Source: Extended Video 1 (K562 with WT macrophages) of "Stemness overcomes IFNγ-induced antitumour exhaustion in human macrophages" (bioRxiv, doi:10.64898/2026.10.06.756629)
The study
The authors make macrophages from human induced pluripotent stem cells, either wild-type (WT) or lacking the transcription factors MAFB and MAF, and compare their response to the cytokine IFNγ and their behaviour with tumour cells.

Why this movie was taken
It belongs to an in vitro cytotoxicity assay and shows the WT co-culture; companion files show K562 alone and K562 with the double-knockout macrophages. K562 (human chronic myelogenous leukaemia) cells carry a near-infrared (NIR) label, presumably the blue overlay; unlabelled cells in phase contrast should be the macrophages. The text cites the video with the assay using macrophages pre-stimulated with IFNγ for 16 h, at 10 macrophages per tumour cell; the file caption does not itself confirm these conditions. Single panel, Incucyte SX5 live imaging. Printed clock 0 to 24 h, 26 frames, so probably about one per hour. Field 0.88 x 0.65 mm; scale bar 200 µm.

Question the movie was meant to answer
Does the number or appearance of labelled K562 cells change over a day with WT macrophages, and if so, how?

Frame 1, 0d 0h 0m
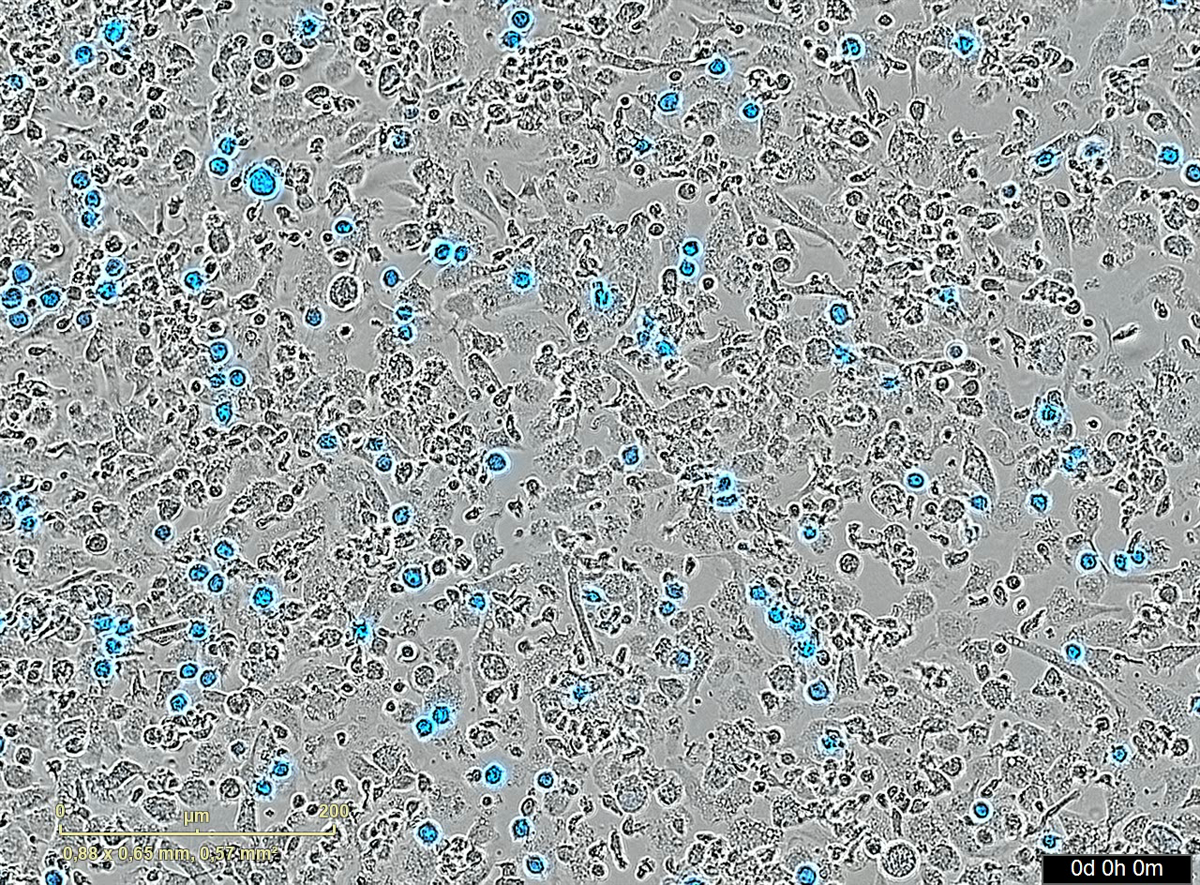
Two human cell types share this dish. The K562 leukaemia cells, marked by the NIR label, are non-adherent and normally divide about once a day, so left alone they should roughly double over the movie. The unlabelled cells, presumably the iPSC-derived WT macrophages, grip the substrate and can probe, engulf and digest targets. In other work, IFNγ-primed macrophages also harm tumour cells without eating them, through cytokines such as TNF and reactive oxygen. Engulfment depends on the balance between "eat-me" signals and inhibitory ones such as CD47. The test is whether WT macrophages hold K562 growth in check, kill the cells, or let them expand.

At the start, the K562 population looks largely intact: roughly a hundred labelled cells, mostly round, smooth-edged and about 15–20 µm wide, lie singly or in small groups, and one is markedly larger, perhaps polyploid or preparing to divide. The macrophages far outnumber them, broadly in keeping with the cited 10:1 ratio. Some are flat, granular or spindle-shaped, while many are small and rounded, so the population is mixed and may include dying or poorly attached cells. Many K562 cells already touch macrophages, and a few have irregular label. That could be early engulfment or mere overlap, which one frame cannot separate.

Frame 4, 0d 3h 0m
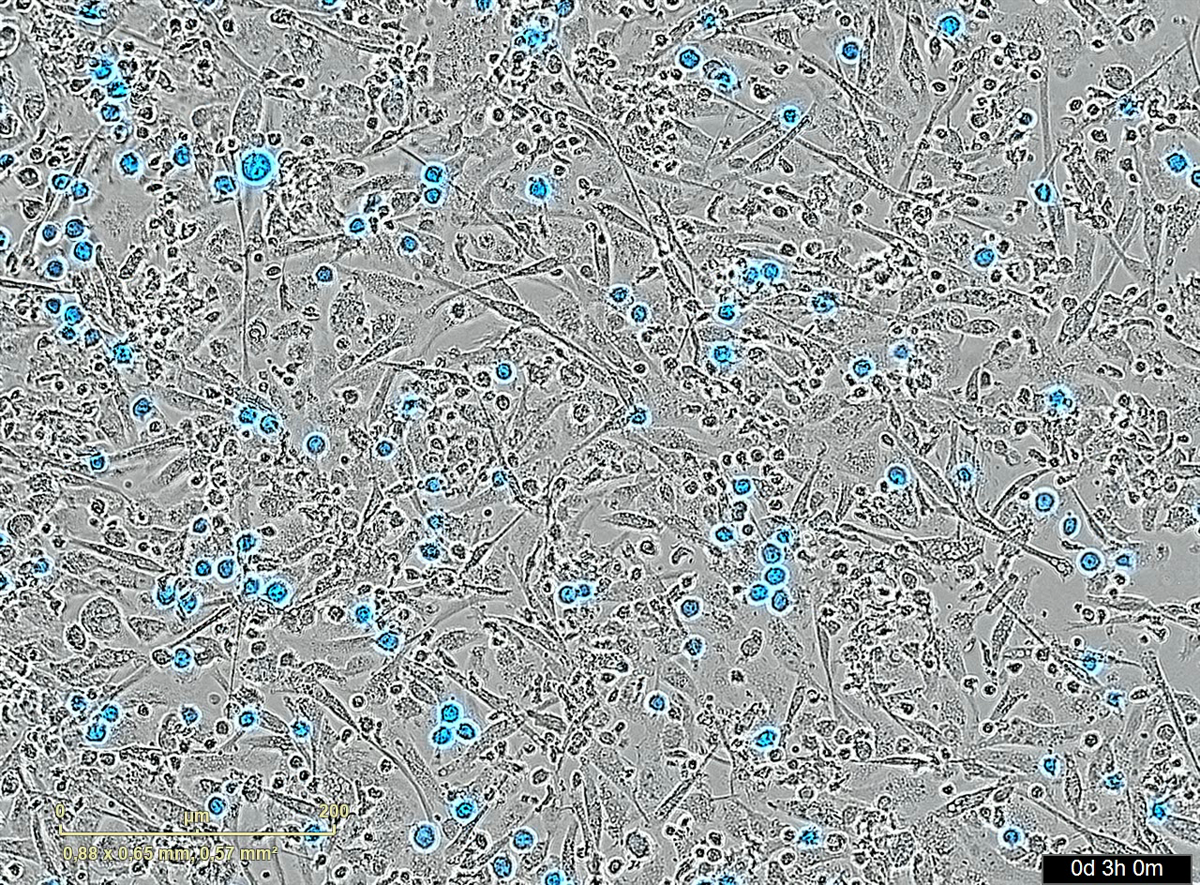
The macrophages spread and polarise over these three hours, while the K562 cells show little sign of dying. Many macrophages that were compact, granular discs are now spindles with thin processes, some over 100 µm long. Much of this happens within the first hour and continues more slowly, a pace that fits integrin adhesion and actin and microtubule remodelling. Recovery from cooling or handling at set-up probably contributes; contact with tumour cells could too, but this movie cannot separate them. Some of the compact cells in the first frame were therefore viable, though many small, rounded unlabelled bodies persist in clumps.

The labelled K562 population stays near its starting number, and most cells remain round and smooth-edged, including the very large one, which now sits at the end of a long macrophage process. K562 cells shift and regroup, perhaps pushed by macrophages or drifting. Some touch spindles and a few have patchy label, but hourly sampling shows no clear engulfment.

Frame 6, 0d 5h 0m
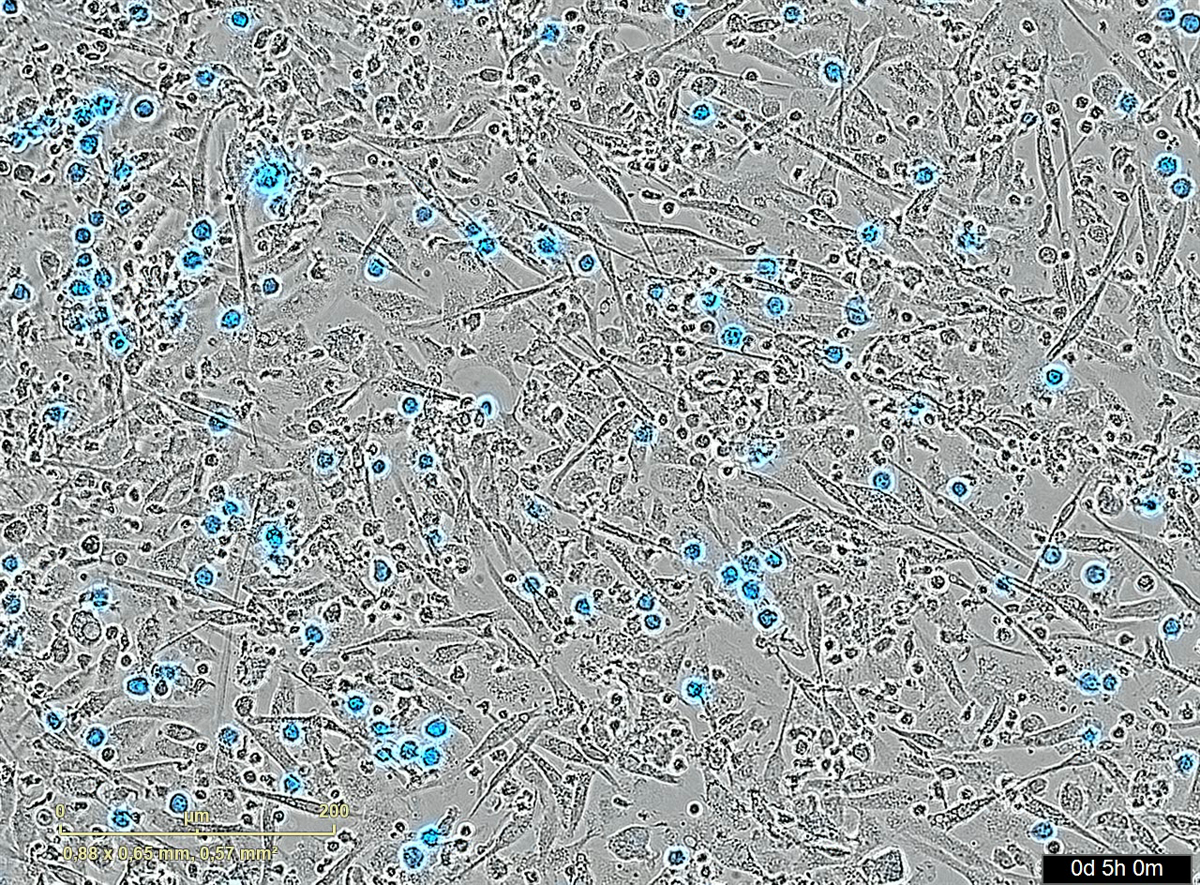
The very large K562 cell is the first to look disturbed, and it does so where unlabelled granular bodies crowd against it. It was round and smooth-edged at 3 h, became brighter and uneven by 4 h, and now has a ragged outline with patchy label, about 35 µm across where it was under 30 µm in the first hours. Macrophages pressing over it, or transient membrane blebbing, would produce this, and so would the start of breakup or nibbling. One ragged frame cannot choose between a reversible contact and damage; a return to a smooth outline would exclude breakup.

It is an exception. Labelled cells remain near their starting number, and most are round with crisp edges. A few others, including some beside the clumps of small unlabelled bodies, carry irregular label, but no whole K562 cell can be followed into a macrophage. The macrophages stay elongated and keep rearranging, so K562 cells continue to meet new neighbours, yet contact has not so far meant rapid death.

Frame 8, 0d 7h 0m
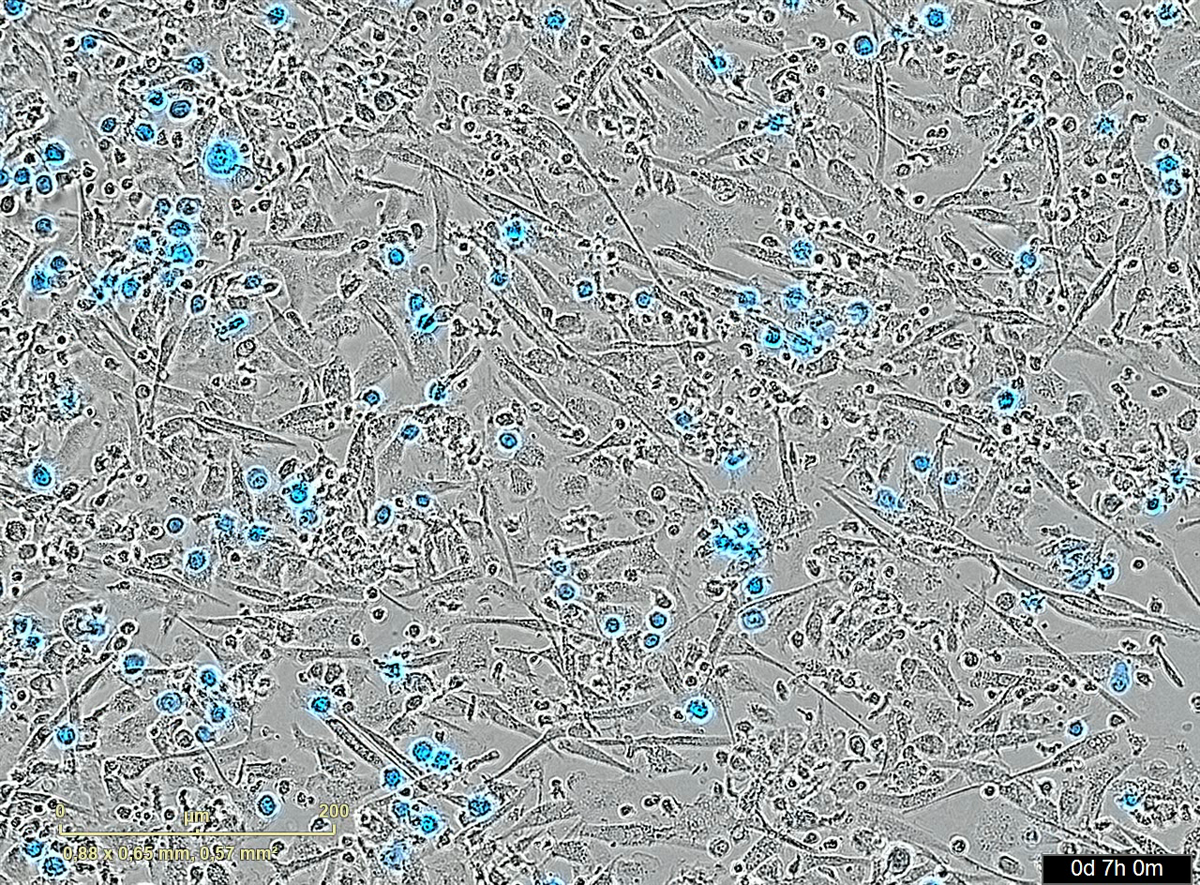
One ordinary-sized K562 cell begins to swell, while the very large K562 cell has survived its crowding: it is round with a continuous edge at 6 and 7 h. Its ragged look at 5 h was probably transient blebbing, or macrophages and small bodies pressed over it.

The swelling cell lies near the edge of the field opposite the large cell. It is round at 6 h, and by 7 h a pale lobe bulges from one side, stretching it to about 26 by 18 µm without loss of label. Early ballooning of a failing cell would look like this; division would too, but the lobe is paler than the rest. Nearby, label also lies in patches within a granular mass, where breakup, uptake or overlap all fit.

A small central group, still separate round cells at 6 h, is a bright, jagged cluster by 7 h, and another group has blurred borders. Crowding or focus could explain both. Most other labelled cells remain round and crisp, with no clear population-wide loss or growth, so any damage is local.

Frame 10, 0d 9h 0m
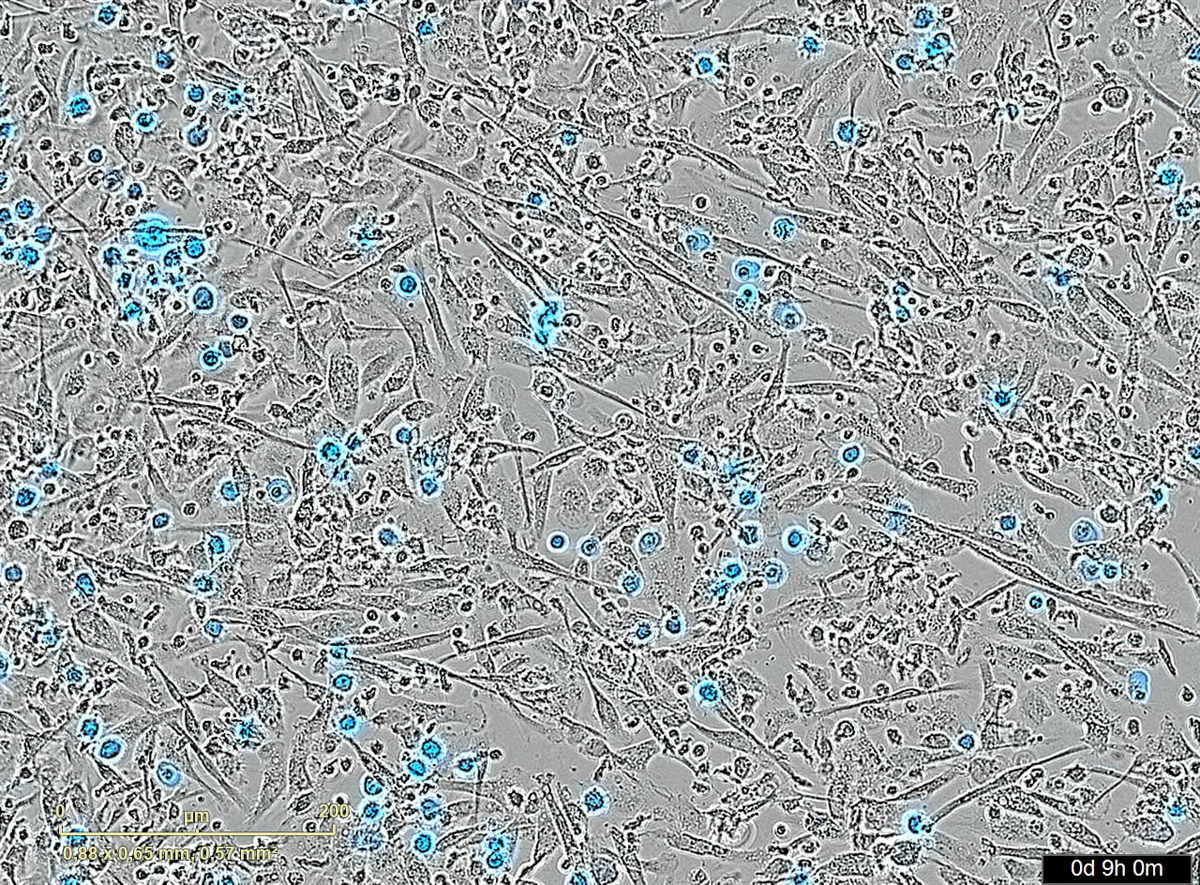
At least one K562 cell is now ballooning, which is the clearest death-like change so far. The cell near the edge opposite the very large cell keeps its lobe at 8 h, and by 9 h the lobe is a smooth, evenly pale bubble beside a small dense core. Its total label has not fallen since 6 h, so its membrane has not yet spilled the contents. Swelling of this kind is typical of lytic death in other cells (PMC11564778). A few more labelled cells look pale or carry a bubble and core at 9 h, including some in the blurred group that has now spread apart.

Clustering, by contrast, is partly reversible. The jagged central group resolves into several separate, round cells by 8 h, and these stay distinct at 9 h, so crowding or overlap explains its look.

The very large cell moves tens of micrometres toward a K562 group, turns ragged at 8 h, and by 9 h lies beneath or against a macrophage process. That group keeps round cells beside patchy label. Labelled numbers show no obvious rise or fall.

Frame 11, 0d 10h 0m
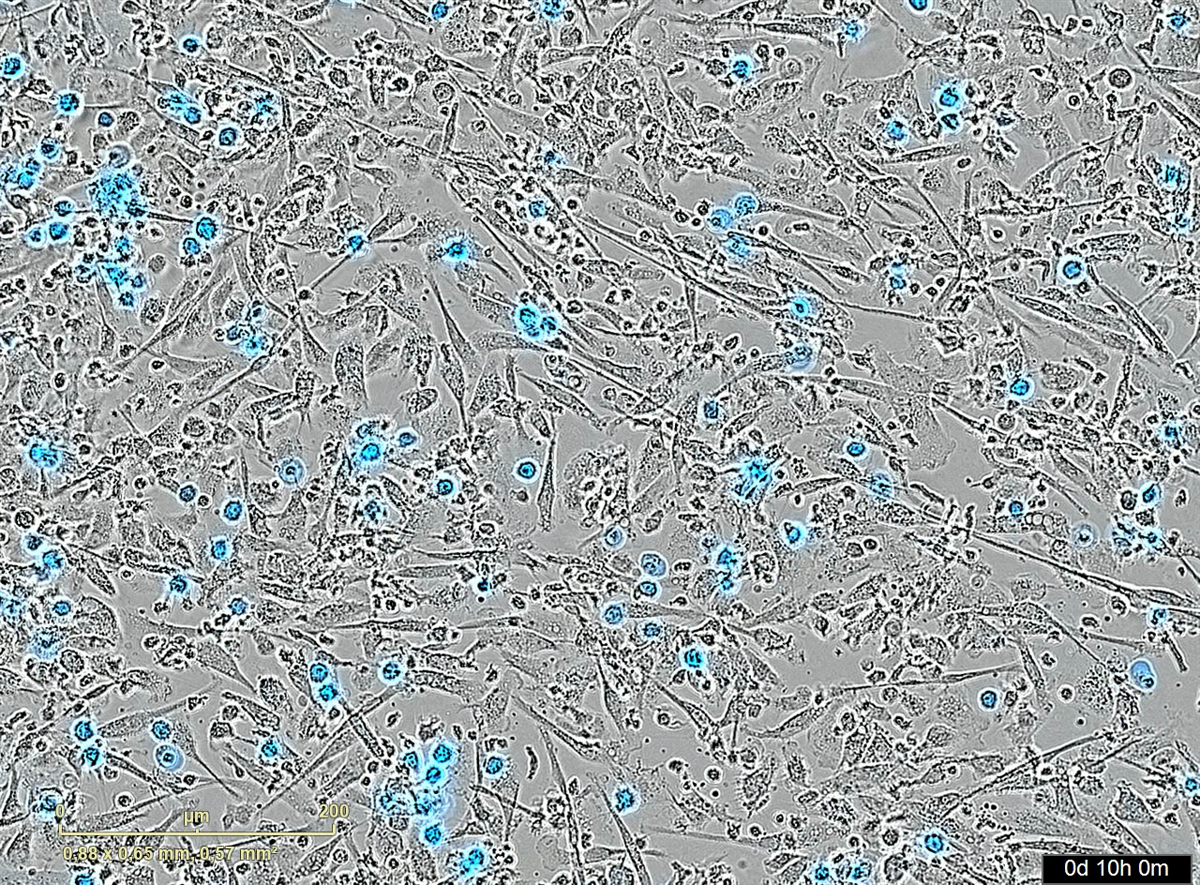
K562 cells are showing two different changes: crowded groups look ragged where they touch macrophages, while separate pale cells swell and probably lyse. The very large cell has gone from a compact, bright body to a wider, speckled mass with no single outline. The K562 cells beside it, several still distinct at 9 h, merge into a jagged cluster, and irregular label also appears in a central group. Other K562 cells stay crisp in the same frame, so a field-wide focus shift does not explain this. Macrophages covering or squeezing the cells would fit, as would blebbing or nibbling, and the large cell has recovered from a similar look before.

The pale cells are the stronger evidence of death. The ballooned cell near the far edge keeps its smooth bubble, core and full label. Close to it, a pale cell with a core at 9 h is only a faint rim by 10 h; if it is the same cell, it has lost roughly three quarters of its label, as rupture would produce. Another, with a faint rim around a dense core, persists at both times. Labelled numbers show no clear collapse or growth, and no complete engulfment can be traced.

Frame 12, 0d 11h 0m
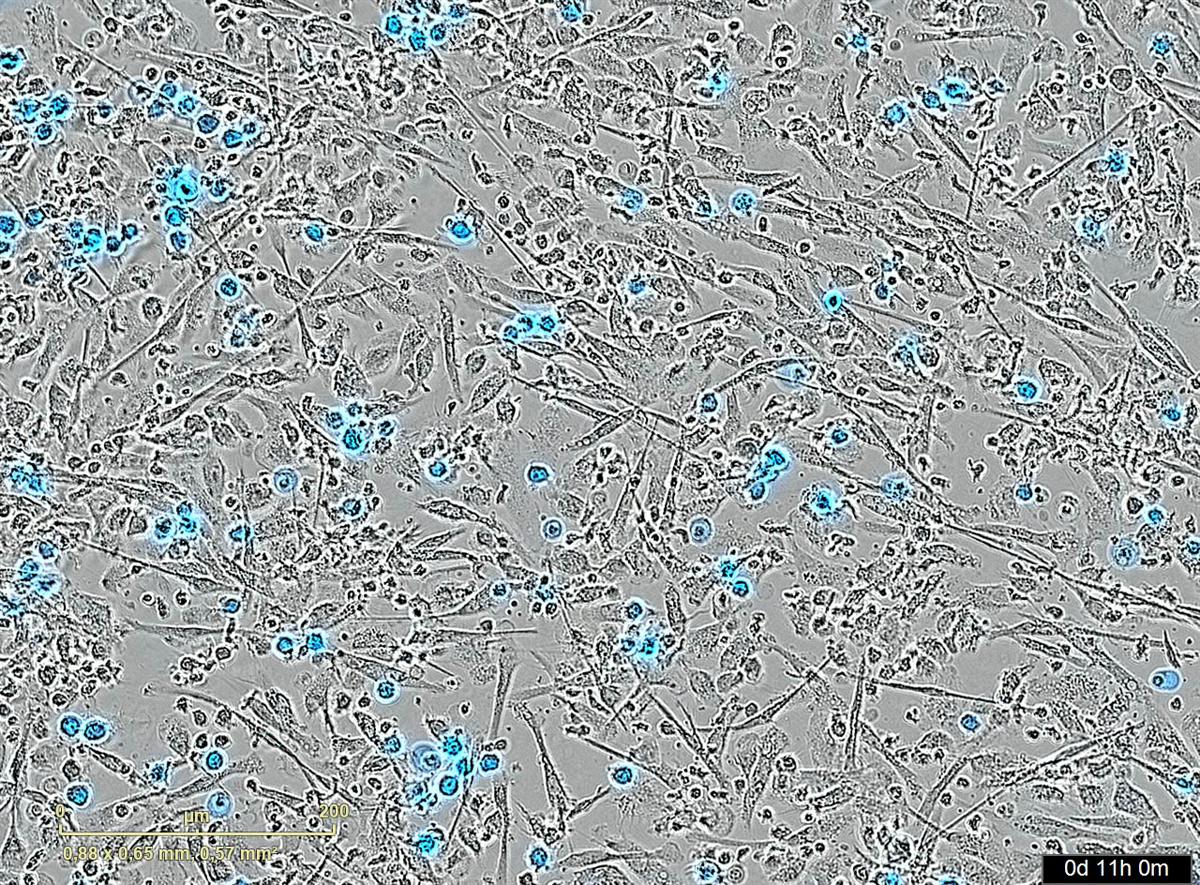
The disrupted K562 groups partly recover, so contact with macrophages is not proof of killing. The jagged cluster near the very large cell now resolves into several separate, round cells, which suggests that crowding or overlap, rather than breakup, explained much of its look at 10 h. The wide, speckled mass has gone from its old place. A bright, more compact body with a ragged rim lies about 50 µm away and is probably the same large cell drawn in again, though an hourly gap leaves its identity uncertain.

The pale K562 cells are better evidence of death because their look persists and they are not rare: about eight are visible now, in a field of roughly a hundred labelled cells. The one with a faint rim and small dense core has barely moved since 10 h, and the cell near the far edge still carries a smooth bubble with its label undiminished after four hours. Several have no macrophage clearly around them. They are probably swelling as osmotic control fails, either spontaneously or through soluble macrophage factors. Most K562 cells keep strong label, with no clear change in number.

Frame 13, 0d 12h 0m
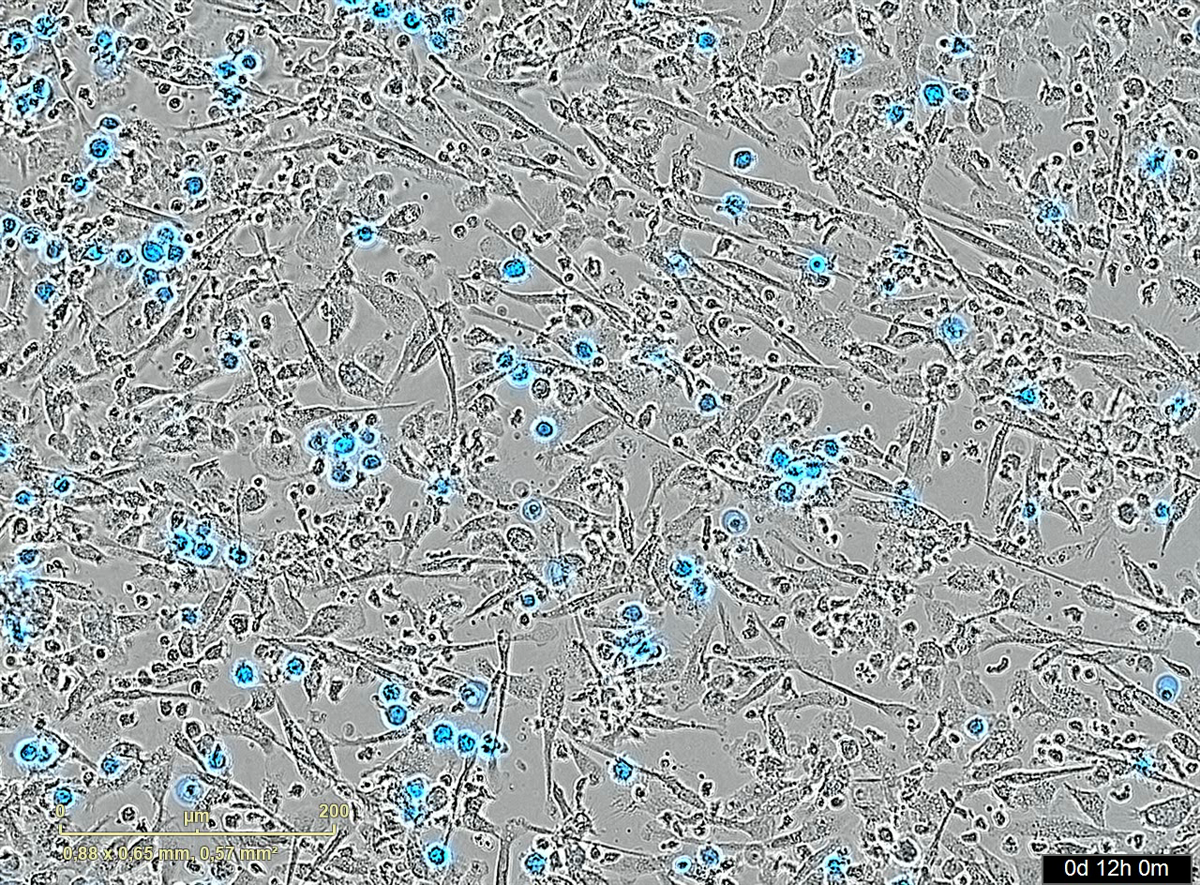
At the halfway point most K562 cells are still intact. The probable very large cell has drawn in again, from ragged to round with a clear edge, about 50 µm away in a group of round K562 cells. Several crowded groups also separate into distinct cells, so much of their raggedness was reversible crowding or contact.

Swelling remains the clearest form of damage. The ballooned K562 cell near the far edge is now a rounder, evenly pale sphere with a small dense core, and it has held its label since 6 h, so its membrane is stretched but probably not open. Several other pale cells with cores lie in open space. A few others are gone from their earlier places, perhaps lysed, detached or cleared. One ordinary K562 cell, round at 11 h, looks uneven and pressed among unlabelled cells; squeezing or early engulfment would both fit. At one edge, a cluster has become smeared label within a granular mass, which may be breakup or uptake.

Labelled numbers look broadly steady. In the companion field of K562 alone they have risen by about 40% by this hour, so growth is missing here through slow division or loss balancing division.

